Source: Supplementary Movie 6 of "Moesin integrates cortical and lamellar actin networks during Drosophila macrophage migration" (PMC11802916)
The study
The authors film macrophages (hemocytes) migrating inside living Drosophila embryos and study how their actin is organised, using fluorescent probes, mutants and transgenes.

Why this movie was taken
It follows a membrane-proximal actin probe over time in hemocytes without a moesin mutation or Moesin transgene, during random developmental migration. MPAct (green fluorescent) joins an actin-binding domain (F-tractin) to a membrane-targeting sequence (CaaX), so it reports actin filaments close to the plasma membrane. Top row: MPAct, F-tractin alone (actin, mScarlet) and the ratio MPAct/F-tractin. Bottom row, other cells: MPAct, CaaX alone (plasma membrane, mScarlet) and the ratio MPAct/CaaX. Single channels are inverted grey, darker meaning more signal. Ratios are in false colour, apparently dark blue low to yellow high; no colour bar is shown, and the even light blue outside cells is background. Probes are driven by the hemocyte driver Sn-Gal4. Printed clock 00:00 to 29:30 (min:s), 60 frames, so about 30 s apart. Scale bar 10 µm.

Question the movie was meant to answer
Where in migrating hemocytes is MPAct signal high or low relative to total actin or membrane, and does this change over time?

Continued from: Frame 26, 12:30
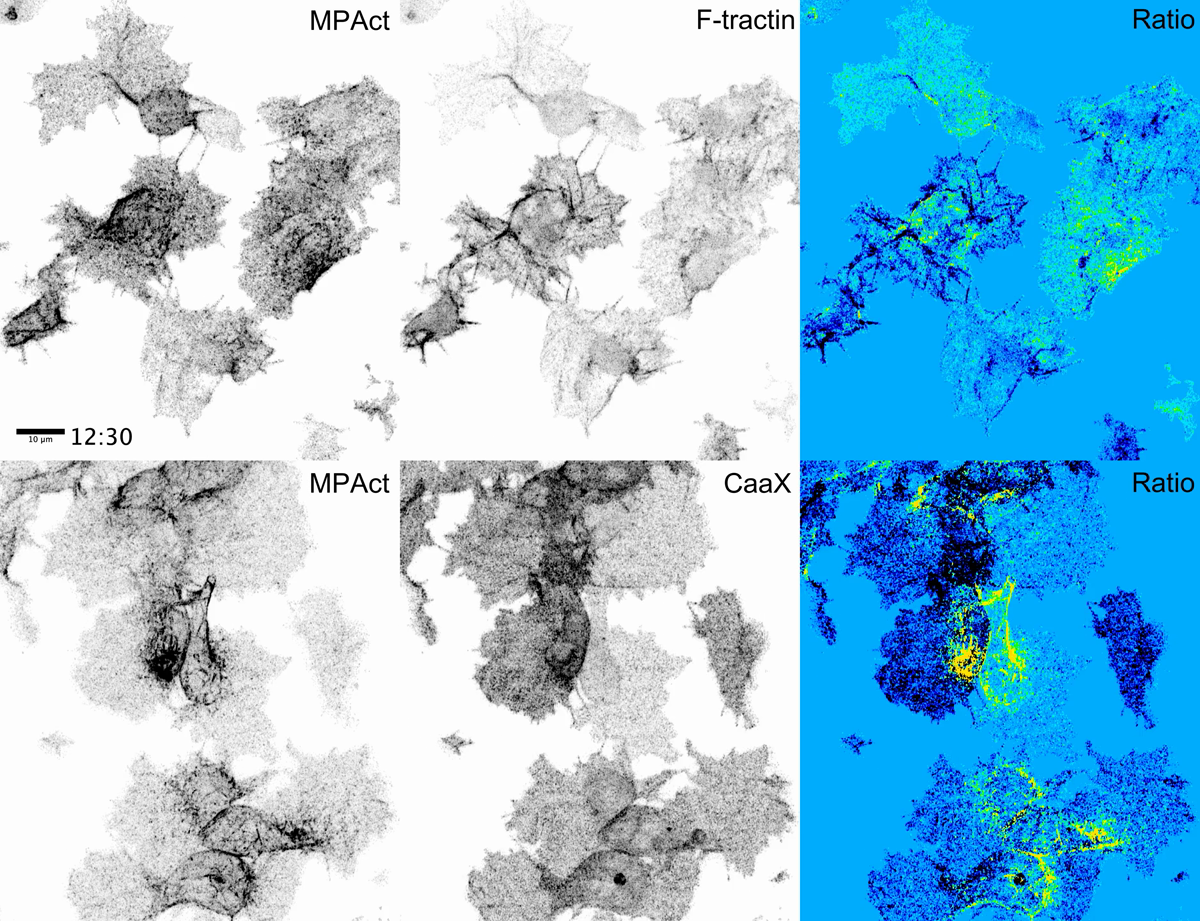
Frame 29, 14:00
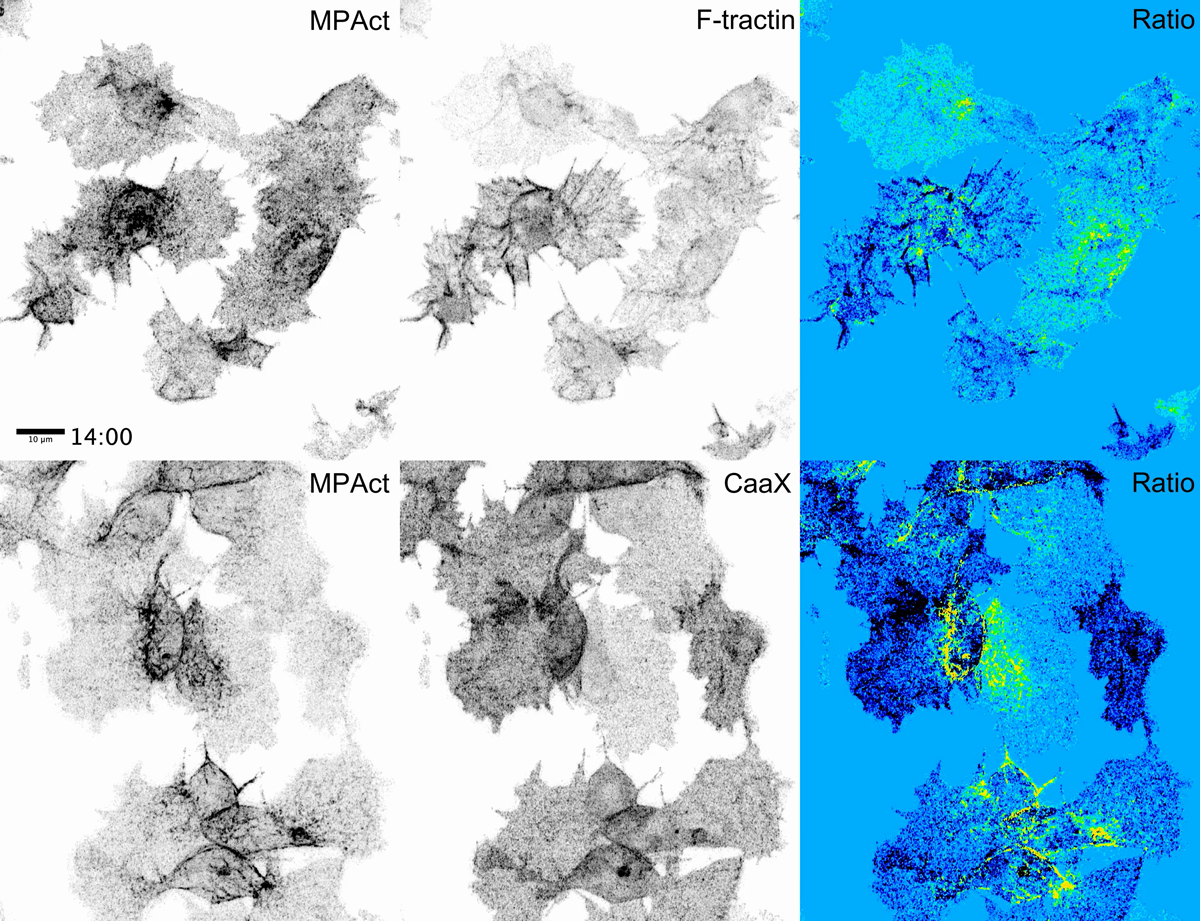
The hemocytes release one set of attachments and spread on others, while membrane-proximal actin moves around their bodies within a minute. In the CaaX-bright cell, the condensed MPAct patch opens into a ring by 13:00, then stays strongest along one flank. The overlap above it thins to a stalk. Its paler neighbour's MPAct-edged taper collapses by 14:00 and the cables spread into a diffuse, moderately high-ratio patch, consistent with tension being lost.

In the lower group, the upper body gains MPAct-rich spikes by 13:30 with high MPAct/CaaX, probably retraction fibres. Low MPAct/F-tractin on spikes in the other cells need not conflict: densely packed filaments could raise both probes.

The upper F-tractin cell condenses MPAct at the base of its tail, opposite its broad lamella, again favouring the rear. The central cell's cable splays into low-ratio bundles as lamella fills the bridge, while the small lower hemocyte shrinks after a brief, low-ratio F-tractin-rich focus at 13:00.

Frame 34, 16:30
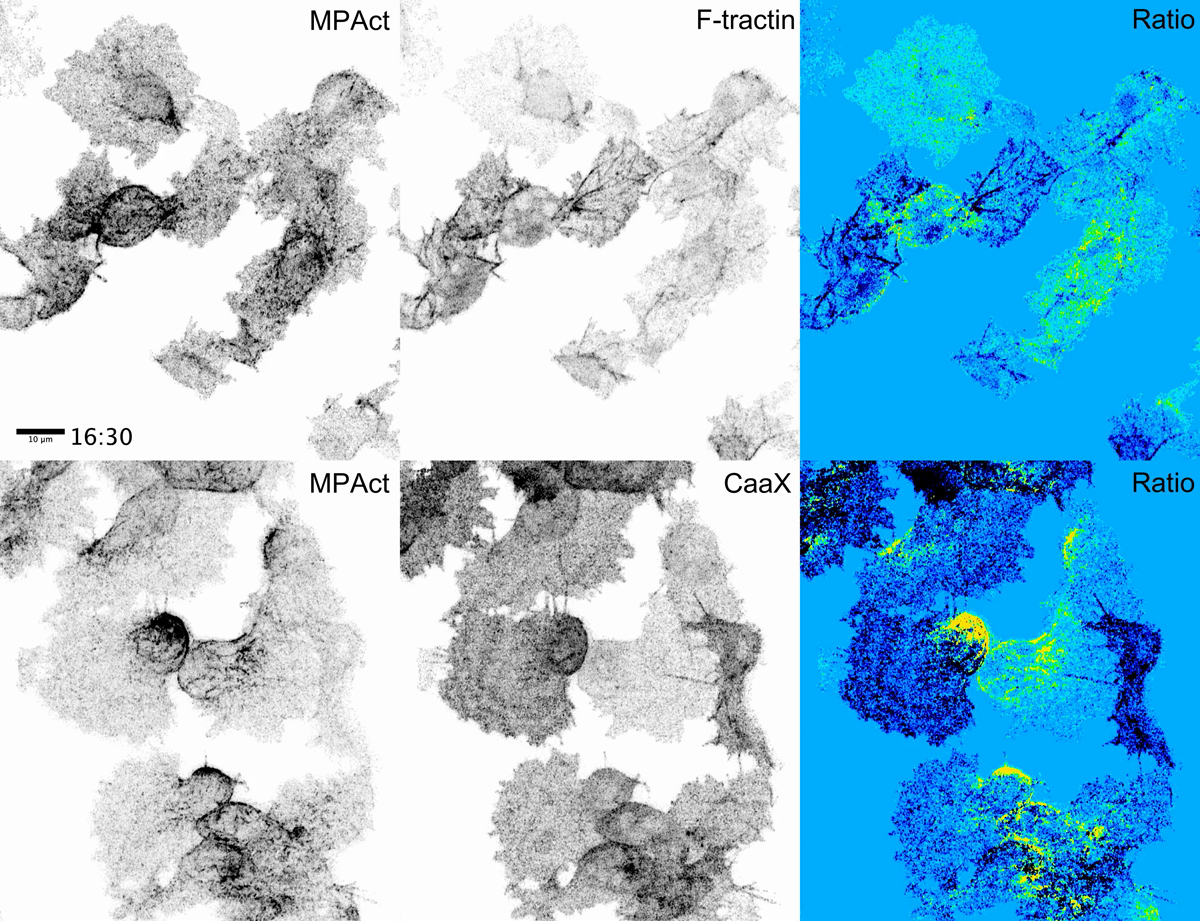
Several hemocytes now round up their bodies and gather membrane-proximal actin on the side that lets go. In the CaaX-bright cell, gaps open in the overlap with the cell above by 15:30. MPAct then condenses from arcs into a cap facing that gap, very high in MPAct/CaaX by 16:00 to 16:30, while thin membrane threads, probably retraction fibres, still bridge it. The rest of the body and the broad opposite lamella stay low, so bunched membrane alone does not explain the cap; contractile cortical flow probably does. The upper body in the lower group likewise exchanges its spikes for a smooth, high-ratio cap on its free edge. The membrane-rich right cell narrows and leaves straight fibres yet stays low, so withdrawal is not sufficient.

The central F-tractin cell rounds up with an MPAct-rich, high-ratio rim. Its low-ratio bundles extend through a fan to the right-hand group, where an aligned cable suggests renewed coupling. The small lower hemocyte collapses to an actin focus at 15:00, then re-spreads.

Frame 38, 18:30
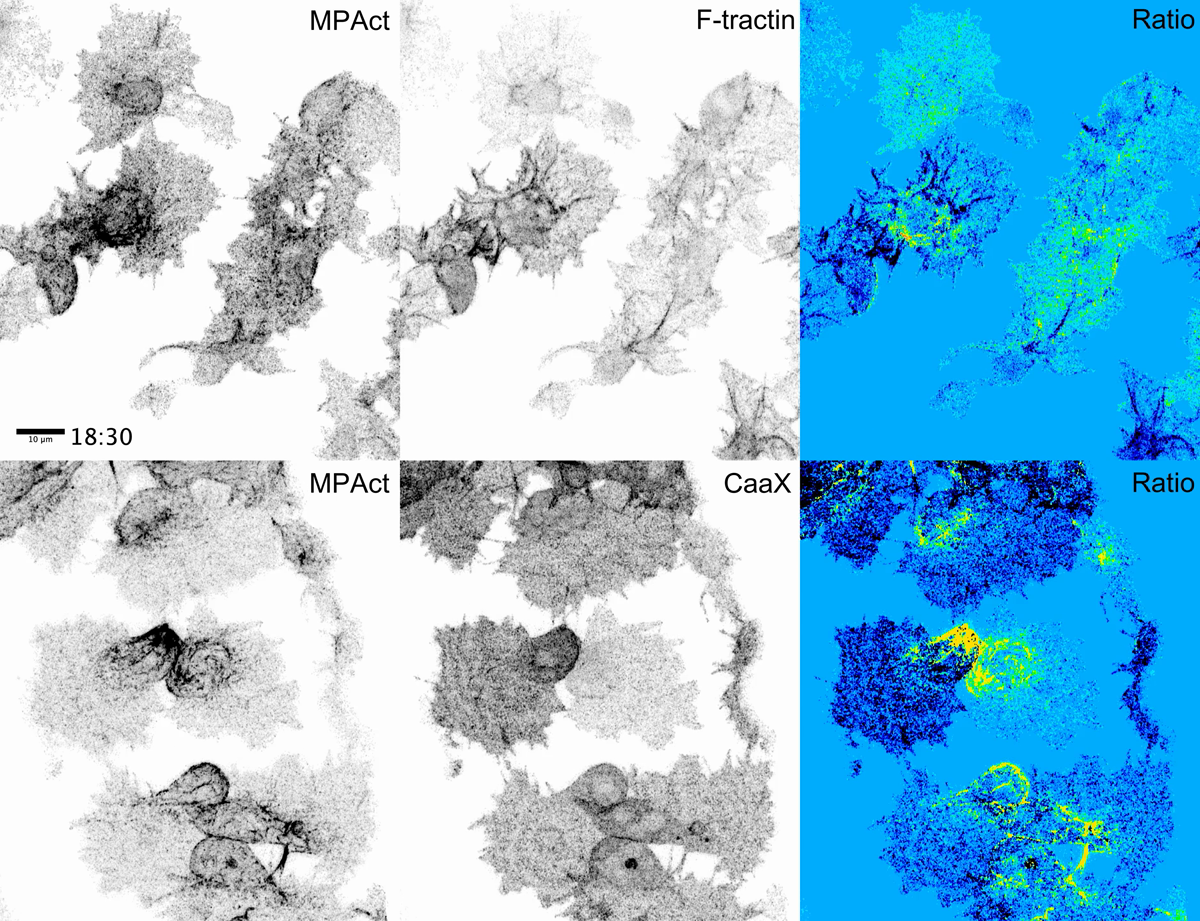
The hemocytes break contacts and quickly respread, and membrane-proximal actin gathers where they release. The central F-tractin cell separates from the right-hand group by 17:30, leaving only a fine thread across the gap at 18:00. MPAct condenses along the lower edge of its body by 18:00, then disperses across the body as a broad, finely ribbed lamella forms. The body keeps high-ratio patches, while the bundles stay low. The small lower hemocyte draws out a thin trailing process, and by 18:30 a low-ratio cable runs from it into the right-hand cell, suggesting traction.

In the uppermost CaaX cell, MPAct streaks converge on the tail tip until 18:00. The tail then recoils and the body rounds up, as expected if it was under tension. The CaaX-bright cell's cap loosens into a ring by 17:30, then regathers into a point with streaks fanning back, probably renewed contraction. Its paler neighbour rounds up into concentric, high-ratio arcs inside a low-ratio fan. In the lower group, a gap opens by 18:00, edged by an MPAct-rich strand with little CaaX, so folded membrane cannot explain its high ratio.

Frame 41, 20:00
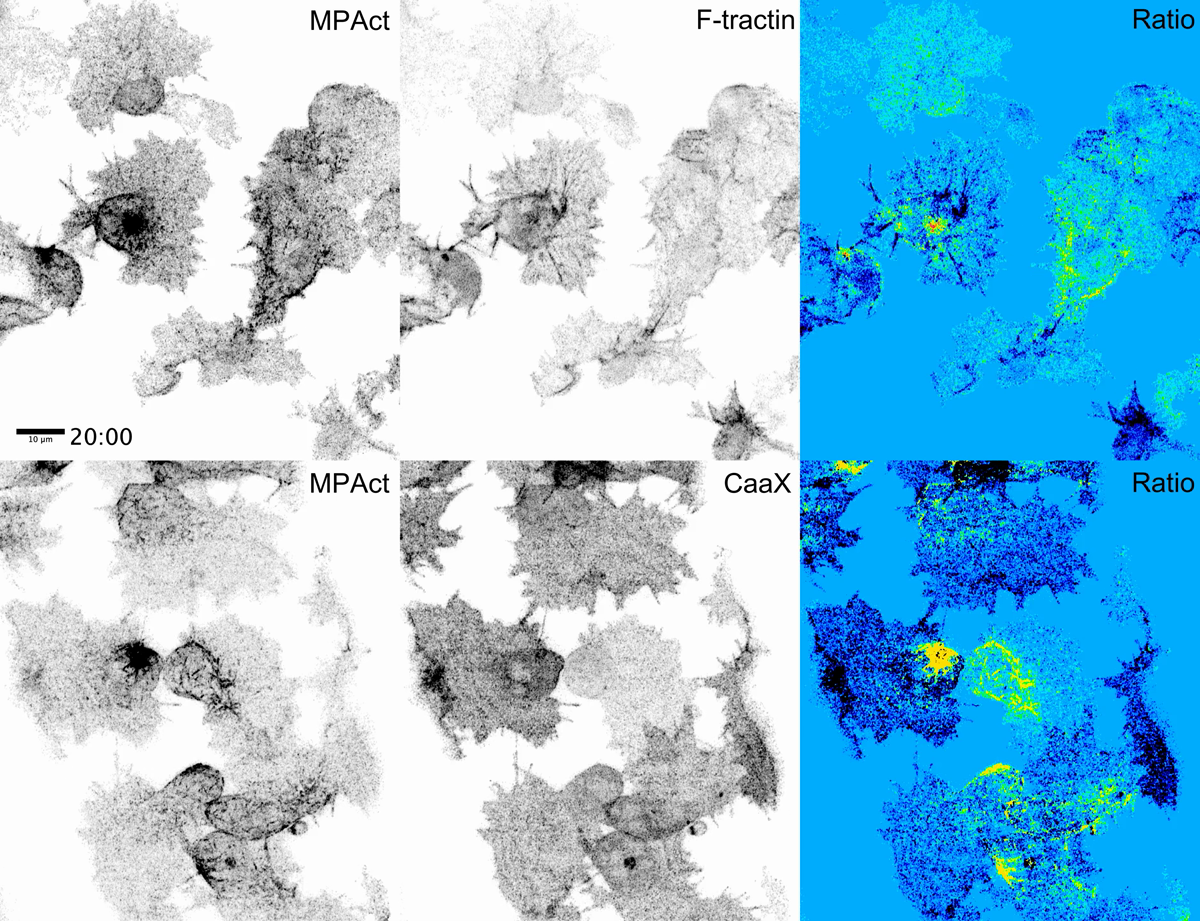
The hemocytes keep releasing their contacts, and membrane-proximal actin now condenses into foci on the bodies as well as rims. In the central F-tractin cell, the bridge to the lower-left neighbour shortens into a low-ratio F-tractin node by 19:00 and has thinned to fine filaments across a gap by 20:00. MPAct first rings the body, then within the last 30 s collapses into a dense spot with a very high ratio. F-tractin rises at the same spot but much less, so a general actin increase cannot explain it. The neighbour also gathers MPAct on its released face. Contractile cortical flow probably drives both.

In the CaaX-bright cell, the MPAct point becomes a cap, then by 20:00 an aster with radiating streaks, without matching CaaX. By contrast, a CaaX-rich patch in its far lamella, perhaps folded or overlapping membrane, has a low ratio. Its paler neighbour's concentric arcs stretch into a tapered outline. The lower group's gap opens outward, and its lower body regathers MPAct along the opposite side.

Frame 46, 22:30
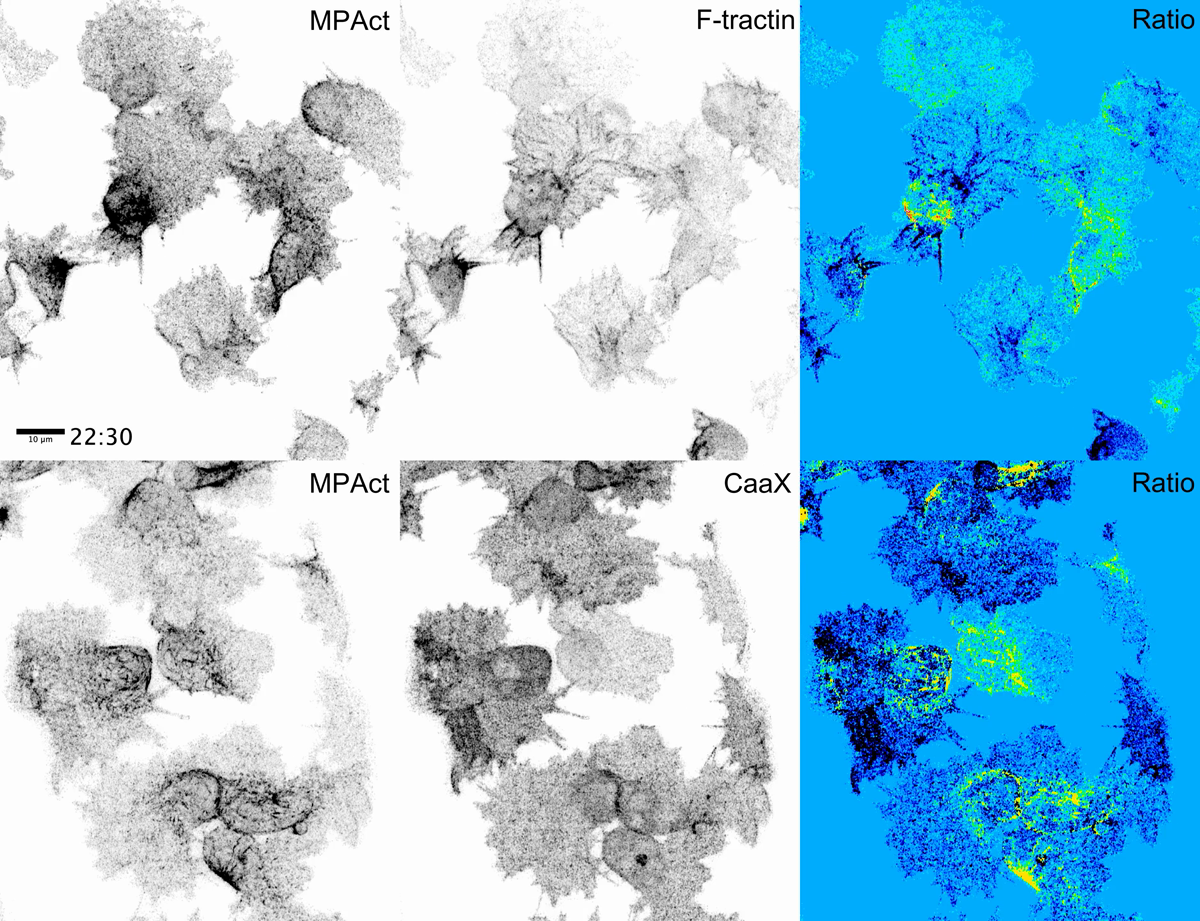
The hemocytes couple briefly and let go again, and membrane-proximal actin gathers on the facing ends of a pair rather than only on a free rear. In the CaaX-bright cell, the MPAct aster becomes a cap at the body tip nearest its paler neighbour. By 21:30 the neighbour's streaks converge on the same point, giving mirrored high-ratio wedges, as if contractile cortices pull across a shared contact. By 22:00 they have parted: MPAct opens into a ring in the bright cell, while the neighbour's body rounds up and its lamella shrinks. CaaX shows no matching wedge. Tension followed by release is the probable cause.

The central F-tractin cell disperses its dense spot within 30 s, gathers MPAct toward the lower-left neighbour until about 22:00, then compacts it over the rounded body. Its fan reaches the upper cell and right-hand group, still with low-ratio bundles. The small lower hemocyte detaches and respreads as a low-ratio fan. In the lower group, the bodies close their gap, and the lowest draws its MPAct into a narrow, high-ratio edge.

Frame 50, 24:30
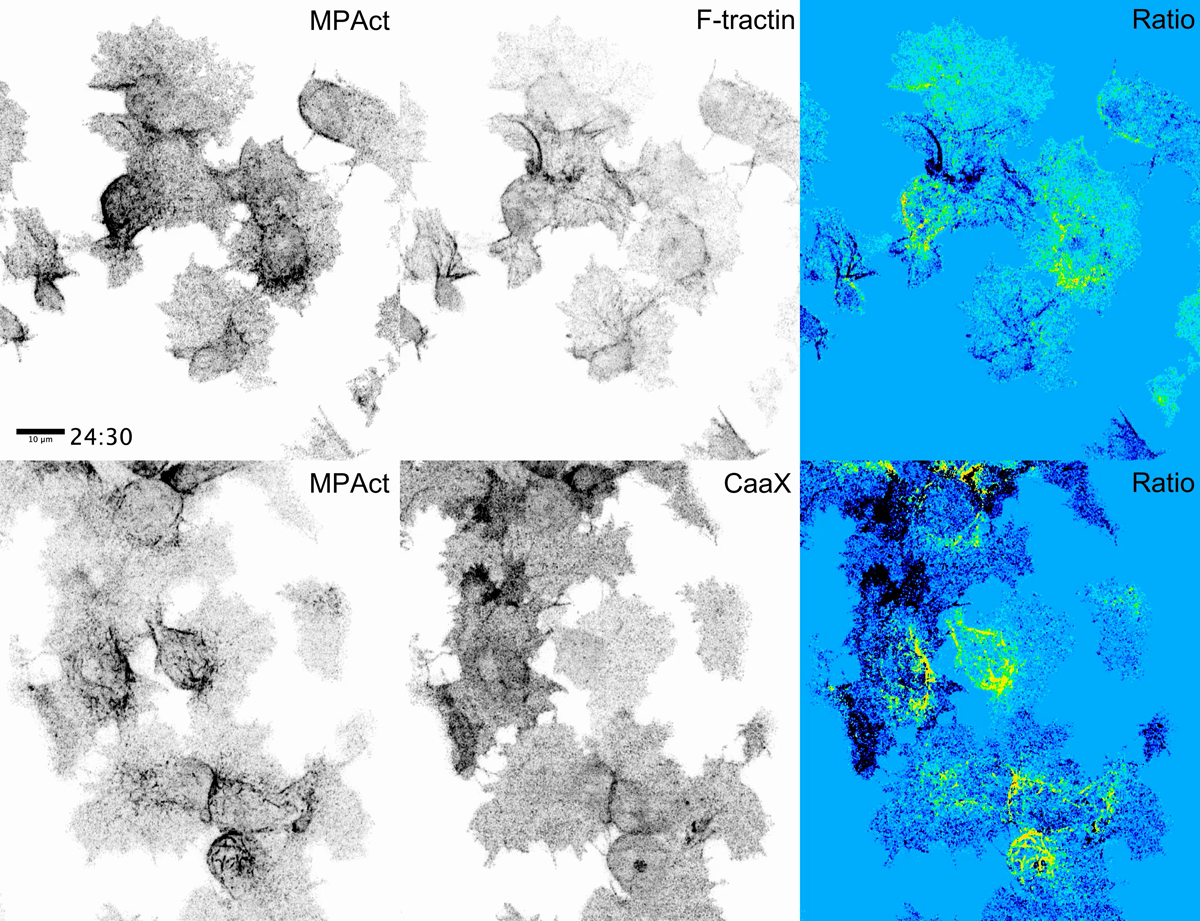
The hemocytes fire brief, unsynchronised pulses in which membrane-proximal actin condenses on the body and reopens within about a minute. In the uppermost CaaX cell MPAct collapses to a focus at 23:00; the CaaX-bright cell follows at 23:30; the lowest cell draws its narrow edge into a spot at 24:00. By 24:30 these become a ring, flank arcs and a streaked, rounded cortex. CaaX shows no matching focus, so cortical contraction probably gathers filaments more than membrane, with each cell on its own timing. The CaaX-bright lamella meanwhile spreads up to the uppermost cell, where their membrane-rich overlap stays very low in ratio.

The central F-tractin cell keeps a broad fan in contact with the upper and right-hand cells, but one margin bows inward between its body and the upper cell. A short F-tractin bundle there at 23:30 has become a thick curved cable by 24:30, with a very low ratio, while MPAct forms a high-ratio crescent on the body's outer face. A concave, cable-lined margin suggests tension between the two contacts. This sharply separates bundled actin from membrane-proximal actin. The right-hand cell gathers MPAct at its trailing end, then rounds up inside a broader lamella.

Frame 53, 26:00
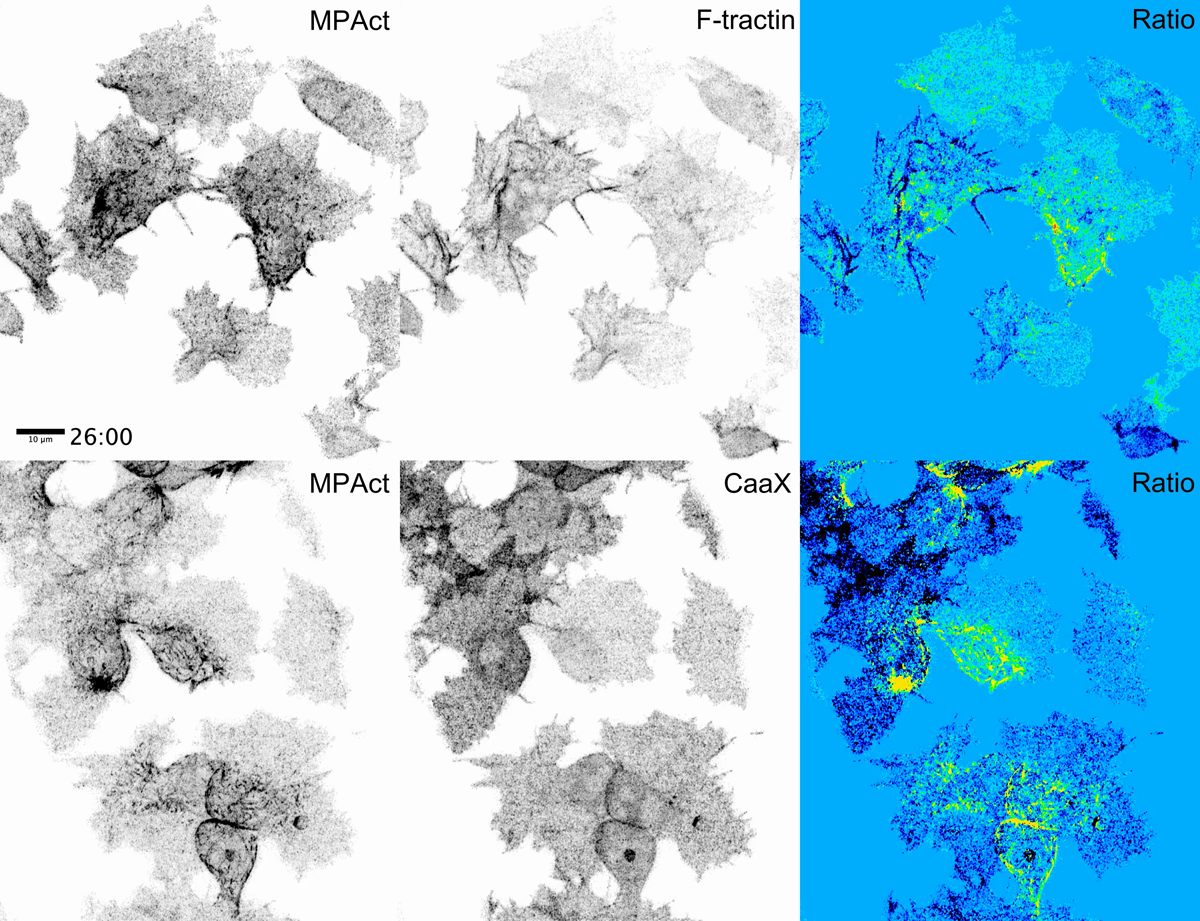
The hemocytes release and re-polarise, and membrane-proximal actin again condenses in separate pulses. The central F-tractin cell pulls away from the upper cell by 25:30 and its fan becomes a spiky, bundle-filled lamella. Its MPAct crescent compacts toward the body centre by 25:30, then breaks into streaks beside a long cable. Spikes and cable stay low in MPAct/F-tractin, as does the strand still joining it to the right-hand cell. That cell spreads on its far side while its MPAct-rich body draws into a tapered, high-ratio tail, giving a clear front and rear.

Among the CaaX cells, the uppermost condenses MPAct into a focus at 25:30 and opens it by 26:00, just as the CaaX-bright cell collapses its own onto one body pole. CaaX barely changes at either focus, again favouring contractile cortical flow. The lowest cell stretches from round to teardrop, with high-ratio MPAct along its sides and at the flat face pressed against its neighbour, so cell contact can also carry membrane-proximal actin.

